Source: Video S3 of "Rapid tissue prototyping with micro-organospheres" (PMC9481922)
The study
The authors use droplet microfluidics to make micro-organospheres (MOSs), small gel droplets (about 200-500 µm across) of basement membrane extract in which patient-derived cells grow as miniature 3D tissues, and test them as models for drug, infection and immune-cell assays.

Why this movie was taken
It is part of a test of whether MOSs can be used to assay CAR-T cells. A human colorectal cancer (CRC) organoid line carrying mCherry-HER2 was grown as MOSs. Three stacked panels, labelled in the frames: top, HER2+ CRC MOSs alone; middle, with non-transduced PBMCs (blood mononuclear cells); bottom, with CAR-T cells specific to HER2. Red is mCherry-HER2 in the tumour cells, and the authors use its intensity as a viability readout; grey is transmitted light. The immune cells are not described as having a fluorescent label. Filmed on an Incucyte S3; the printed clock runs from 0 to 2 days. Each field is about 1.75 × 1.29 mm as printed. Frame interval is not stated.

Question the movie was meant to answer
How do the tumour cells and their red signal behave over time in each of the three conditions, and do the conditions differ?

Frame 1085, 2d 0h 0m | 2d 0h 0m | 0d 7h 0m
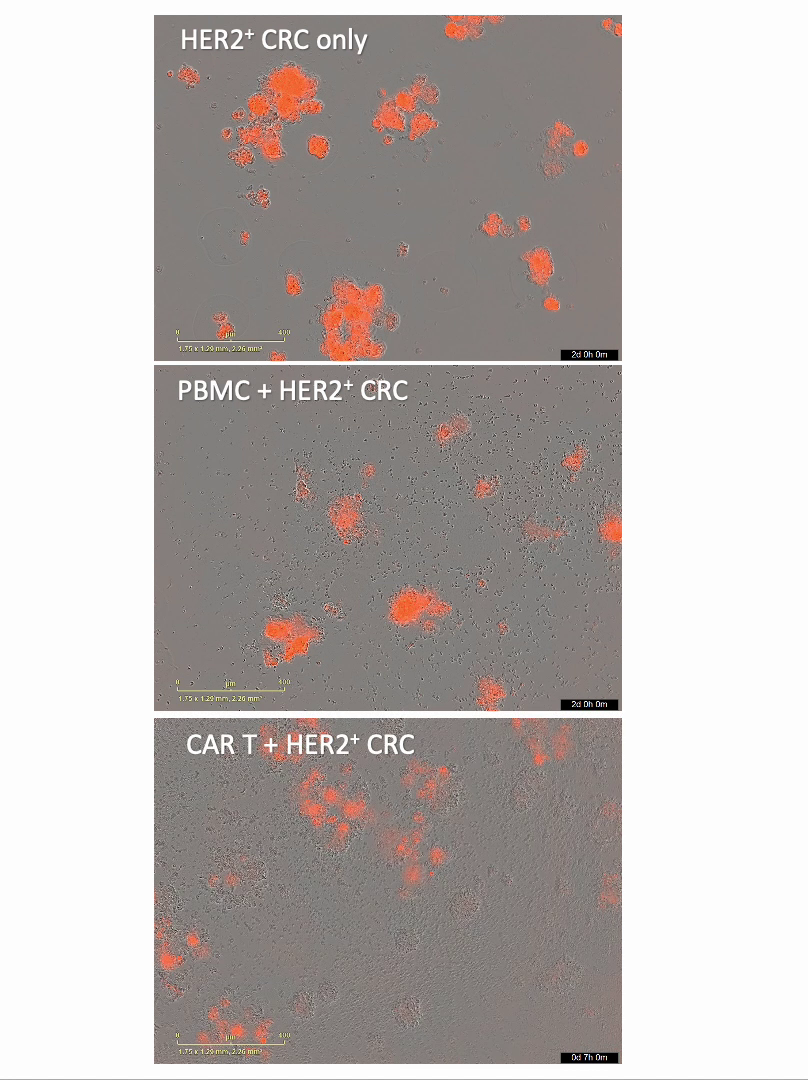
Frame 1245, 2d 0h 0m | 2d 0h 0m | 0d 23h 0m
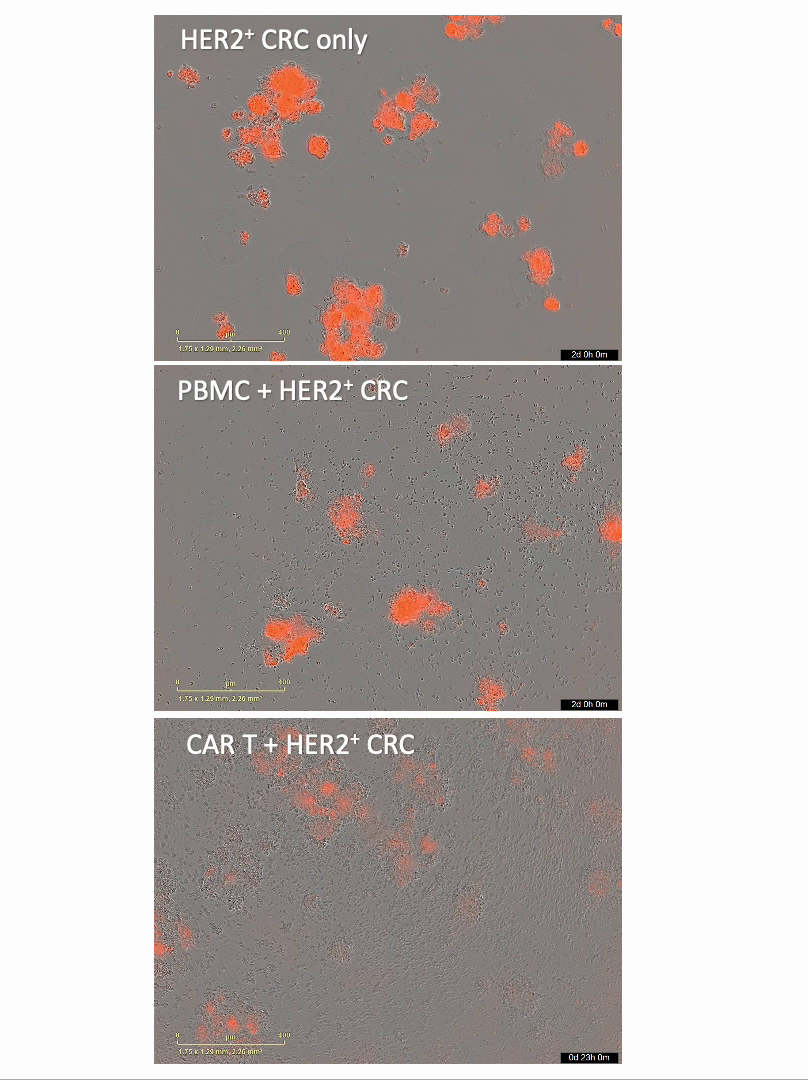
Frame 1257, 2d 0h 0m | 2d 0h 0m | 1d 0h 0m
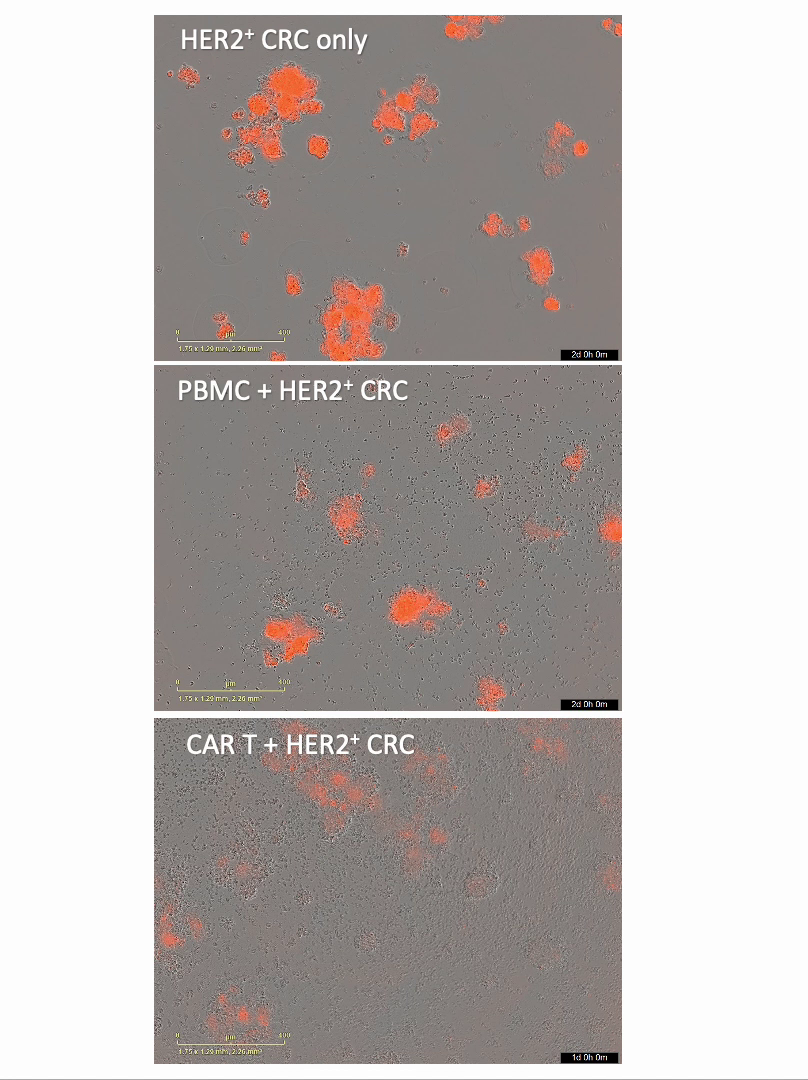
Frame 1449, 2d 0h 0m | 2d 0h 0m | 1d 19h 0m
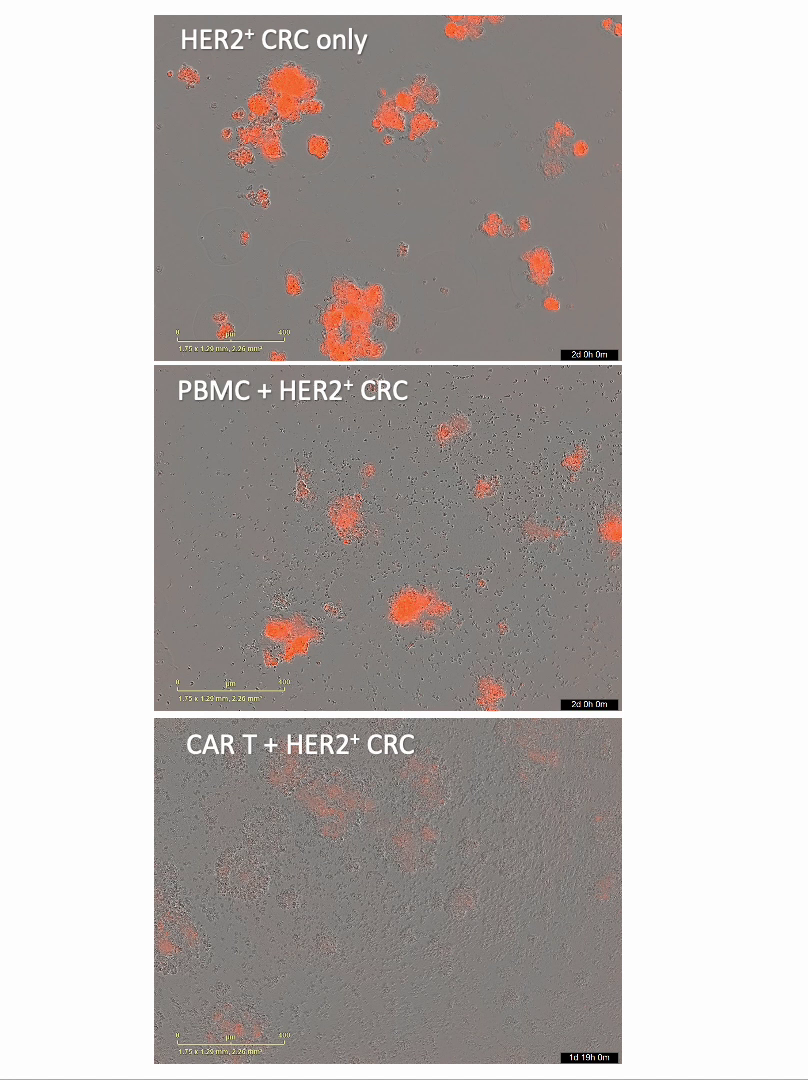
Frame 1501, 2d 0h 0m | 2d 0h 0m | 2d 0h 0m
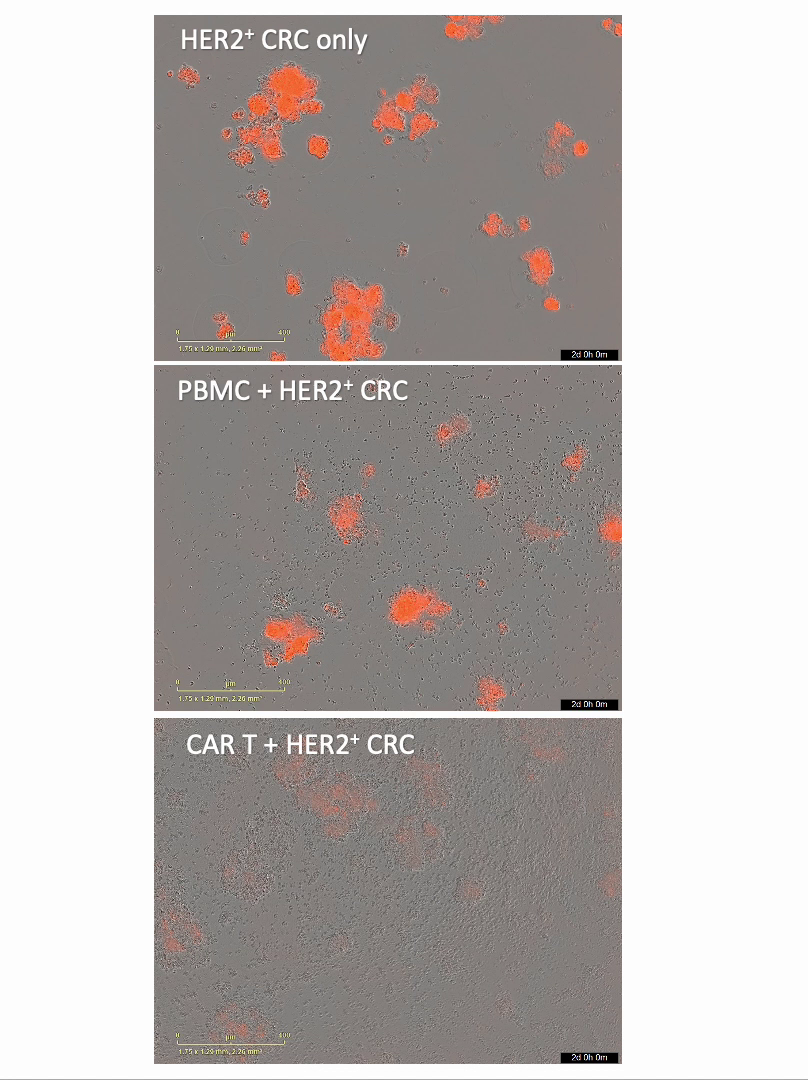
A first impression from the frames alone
CAR-T reporter loss has no clear lag and looks close to a constant fractional rate. Seen: the approximate mCherry-HER2 fractions in the notes are two thirds at 7 h, half at 13 h, a little over a quarter at 23 h and about a twentieth at 43 h. Inference: these lie near one exponential with a half-time of roughly 12 h, perhaps somewhat faster late. T cells that must search, cross gel and proliferate would be expected to give a delay followed by acceleration. A near-constant fractional loss in every group could mean immediate access with a constant killing hazard. It could also mean that reporter synthesis stopped early, for example through cytokines or HER2 internalisation, and existing protein then decayed. The second option would make the viability readout partly a protein-turnover readout.

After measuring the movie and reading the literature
Tumour red signal fades early under CAR-T cells
When T cells engineered to attack the tumour are present, the tumours' red marker fades from the first hours with no long delay, as the paper's own time-course graph already plots, but whether the fading means cell death cannot be told from the movie.

No death dye, reporter half-life or HER2-independent label exists here, so the cause of the red loss is untested. What can be tested is its shape, in seven tumour groups of one field.

The first reader saw mCherry-HER2 fall without delay, at one fractional rate with a half-time near 12 h. The early fall is real. Over 49 hourly points, summed signal is about 0.95 by 3-4 h and 0.86 by 7 h. On total signal none of seven groups needs a lag; at moderate cuts four or five of seven prefer one, of 5 h at most, and peak brightness in two groups suggests 7-10 h. So there is no long lag in total signal, but a short one is not excluded.

The rest of the description is weaker. The half-time runs from 29 to 10 h with the intensity cut, and the reader's fractions match cuts of 30-45. Groups do not share one rate: five of seven lie at 0.025-0.034 per h, two dim or edge groups far lower, and half-times span 8-20 h at cut 30. 'Faster late' is mostly thresholding, since a simulated pure exponential bends nearly as much. Small tumours appeared to fade first, but one of two uniform-decay controls shows the same trend.

The loss is seen only with CAR-T cells: to 0.29 of the start, against 1.03 with PBMCs and 1.65 alone.

I infer early contact killing. Small cells already crowd the tumours at the start, texture there exceeding the immune-free panel (12.4 against 4.1), and the cells were pre-activated, so they need neither search nor expand first. But PBMCs crowd almost as closely without fading, and my texture ratio failed its own control, so contact is not proven. Constant-hazard killing is a usual model form.

Turnover or stripping remains possible: the reporter is fused to the CAR target, CAR-T cells carry dim mCherry, and antigen stripping is known for another target. The paper's curve drops fastest at about 3-7.5 h then slows, and bulk domes lag (read by eye). This argues weakly against a single protein half-life.

Fig. 4G already plots the time course, Fig. 4E shows this very field, and the text gives about 60% loss at 12 h. Only a kinetic reading is missing, and one compressed field cannot supply it. I score it low.

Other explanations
1. Reporter turnover after synthesis stopped (cytokine or HER2 internalisation), about 20% as main cause. For: smooth decline; 5 of 7 groups at 0.025-0.034 per h on total signal; the late bulk slope, about 0.06 per h between 25 and 47 h, is not far from MOS rates (inference from eye-read). Against: in Fig. 4G the MOS curve loses about 0.12 per h between 3 and 7.5 h and 0.04-0.05 per h late (eye-read), unlike one half-life; but that plot is size-filtered, so this is weak. Bulk is delayed, though its dose may differ. I found no usable HER2-mCherry half-life.
2. Antigen stripping by CAR-T cells, about 12% as main cause, plausible contributor. CAR-mediated antigen loss is known for mesothelin. Not separable here, because CAR-T cells carry dim mCherry of their own.
3. Optical or display cause (cover, focus, bleaching), about 8% for the loss itself. Against: the PBMC panel is crowded yet holds at 1.03. Sharpness rises to mid-movie then falls a little (2462 to about 4245 to 3715), which does not follow the red. Display thresholding is, separately, the main cause of the late bend.

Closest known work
Nearest: PMC9481922 (passages and Fig. 4 opened): same experiment, and Fig. 4G already plots early loss with no long lag. Left as new: only per-group fits and their dependence on threshold, from one compressed field. PMC10384826 (passages opened): CTL killing of B16 cells in gels modelled with constant per-capita killing; differs in cells and in counting survivors; simple mass action did not describe the data precisely. PMC7014796 (passages opened): mass-action CAR-T model on impedance data, not organoids. PMC11274748 (passages opened): quick fall of dye in CD19 CAR-T targets; dye not antigen-fused. PMC8771540 (passages opened): T-cell killing of colon organoids by caspase-3 probe, with lower CEA on survivors; engager antibody, not CAR. PMC9313125 (passages opened): CAR-T trogocytosis lowers mesothelin on targets; different antigen.

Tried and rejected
Small tumours fading first: rho 0.61, 0.53 on cleaned spots; the PBMC uniform-decay control gives 0.49 but the CRC-only control 0.18, so unproven. Late acceleration: mostly reproduced by thresholding a pure exponential. Stepwise spot losses: not usable, mixed with tracking loss, edge exit and a bad alignment at 40 h. Group F discarded: red more than doubles at 2 h as it enters the field. CAR-T mCherry floor: fits give about 0.2 in A, 0.09-0.23 in C and near 0 in E, unresolved. Texture ratio as a contact test: failed its own control. Lower texture in C, the one group with a lag at cut 8: a single case, and C is blurred, so not used.

